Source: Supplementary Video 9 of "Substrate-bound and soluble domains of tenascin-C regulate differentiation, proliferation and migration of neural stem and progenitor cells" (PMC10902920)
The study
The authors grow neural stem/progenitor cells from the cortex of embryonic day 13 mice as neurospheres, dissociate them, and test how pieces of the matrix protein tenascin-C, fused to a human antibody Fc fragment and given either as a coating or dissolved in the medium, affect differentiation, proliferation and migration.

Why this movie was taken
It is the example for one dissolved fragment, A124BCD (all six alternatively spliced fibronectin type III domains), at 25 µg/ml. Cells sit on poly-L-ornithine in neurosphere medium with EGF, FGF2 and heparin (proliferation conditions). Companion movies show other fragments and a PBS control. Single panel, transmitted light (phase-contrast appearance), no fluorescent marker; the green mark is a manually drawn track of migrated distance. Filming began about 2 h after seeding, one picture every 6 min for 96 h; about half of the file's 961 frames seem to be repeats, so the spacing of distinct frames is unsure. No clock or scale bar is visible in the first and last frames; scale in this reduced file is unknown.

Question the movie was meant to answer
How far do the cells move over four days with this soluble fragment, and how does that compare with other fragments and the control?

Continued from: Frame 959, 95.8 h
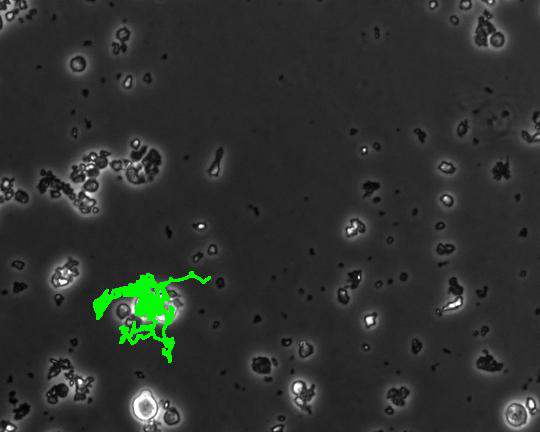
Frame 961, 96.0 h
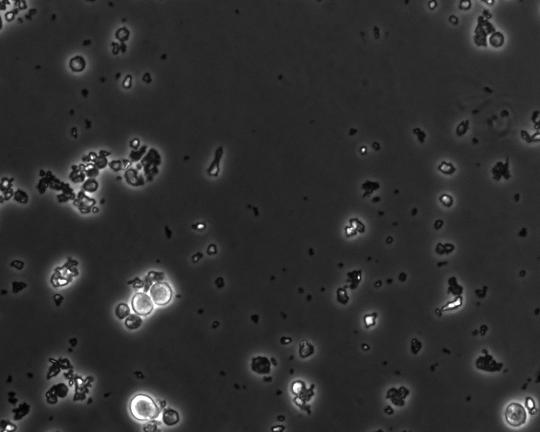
The tracked progenitors end as a small, compact group of round cells rather than a dispersed or spreading family. With the track no longer drawn over them, two large, similar, bright-rimmed cells sit pressed together, the nearer one touching the small grey cell and a second grey body, with debris on their upper side. The change in appearance is mostly this unmasking, since the rest of the field barely moves. The pair's similar size would fit sister cells, but two progenitors that met and adhered would look the same, and the track could have hidden a division. Two bright cells turning about each other could also explain the "bright part" that seemed to swing around the grey cell. The debris I called mostly gone was at least partly still attached beneath the track.

Neither bright cell shows a process, consistent with strong cell-cell adhesion and little substrate traction. The bottom cell smooths from pointed to oval, so its cortex probably remains active. Any A124BCD effect still needs the control.

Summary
Neural progenitors balance cortical contraction, adhesion to neighbours and grip on the substrate; here the first two seemed to dominate. Cells began sparse and rounded, and through 3.8 h they reshaped their surfaces and gathered debris without clear migration. Several round bodies that began phase-dark slowly became refractile by 12–20 h, so they were living cells recovering from dissociation. Between 3.8 and 7.0 h the tracked cell moved to an attached neighbour and joined a cluster. It then mostly shuffled within that cluster, with a larger excursion around 53 h, a return by 61 h and turning near a stationary grey cell thereafter. Elsewhere, clusters formed, drifted or detached. Two cells probably divided: one body became two between 28.6 and 28.8 h at the upper left and between 33.4 and 33.6 h at the lower left. All four presumed daughters then turned dark, at about 31, 41, 44 and 51 h. Most other isolated cells also ended dark and granular, probably through membrane rupture, and by 85 h few survived. At 96 h two large, bright-rimmed cells remained pressed together, with a bright cell below them. The track hid part of the cluster, so divisions there could have been missed.

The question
The tracked cell travelled far along a folded path but gained little distance. The last visible track point lies roughly three initial cell widths from the start, or about two once the early field drift is removed, and most of that was gained by 7.0 h. The farthest excursion, near 53 h, reached about six widths after drift removal. Micrometres cannot be given without a scale, speeds are unsure because of repeated frames, and overlapping cells make the tracked identity uncertain.

The companion examples look very different. This track spans about a fifth of the field in each direction. In the PBS example the cell stayed within about one and a half widths for the first 28 h, then its growing sphere ranged over four-fifths of the field's width. The single examples with soluble domain 78 and soluble CD also built multicellular clusters with wide tracks, whereas coated A124BCD gave a confined track and few survivors. The difference is thus mainly failure to form a growing, mobile sphere. Each condition is one chosen field, and sphere displacement may be drifting rather than crawling, so this suggests but does not prove an A124BCD effect.

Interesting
The population may fail through death after division rather than lack of division. Two probable divisions gave four cells and all died within about 18 h, while the PBS example grew a sphere. Confidence is high that daughters were lost if these were divisions, low that A124BCD is the cause. Count divisions and deaths across many fields with a nuclear reporter and a viability dye, with and without the fragment.

Some survivors enlarge without visible division. The bottom cell widened from about 1.3 to 1.7 times the tracked cell's initial width between 57 and 85 h, roughly doubling its volume if spherical. This could be growth with blocked division, swelling or unresolved cells. Confidence is high for size, low for cause. Use EdU and a nuclear reporter.

A brief spindle can mark dying rather than migration. Three cells contracted and brightened, drew into a spindle near 22.5, 26.5 and 81.8 h, and collapsed within about two hours. Progenitors elsewhere also round up and brighten before dying [PMC6078350]; residual attachment points may pull the shrinking cell into a spindle. Confidence is moderate; several cells died without a clear spindle. Add caspase and membrane-integrity dyes.

Angular granular pieces accumulate and are moved by cells. Dark pieces nearly tripled in the first 12 h here and stayed far fewer in the PBS example and the two other soluble-fragment examples. They could be dissociation debris or aggregated fragment preparation, and the coats they form could themselves affect adhesion or survival. Confidence is high for the difference between these movies, low for its origin. Film the medium with fragment but no cells, filter it, and use pH-sensitive labelled pieces to test uptake.

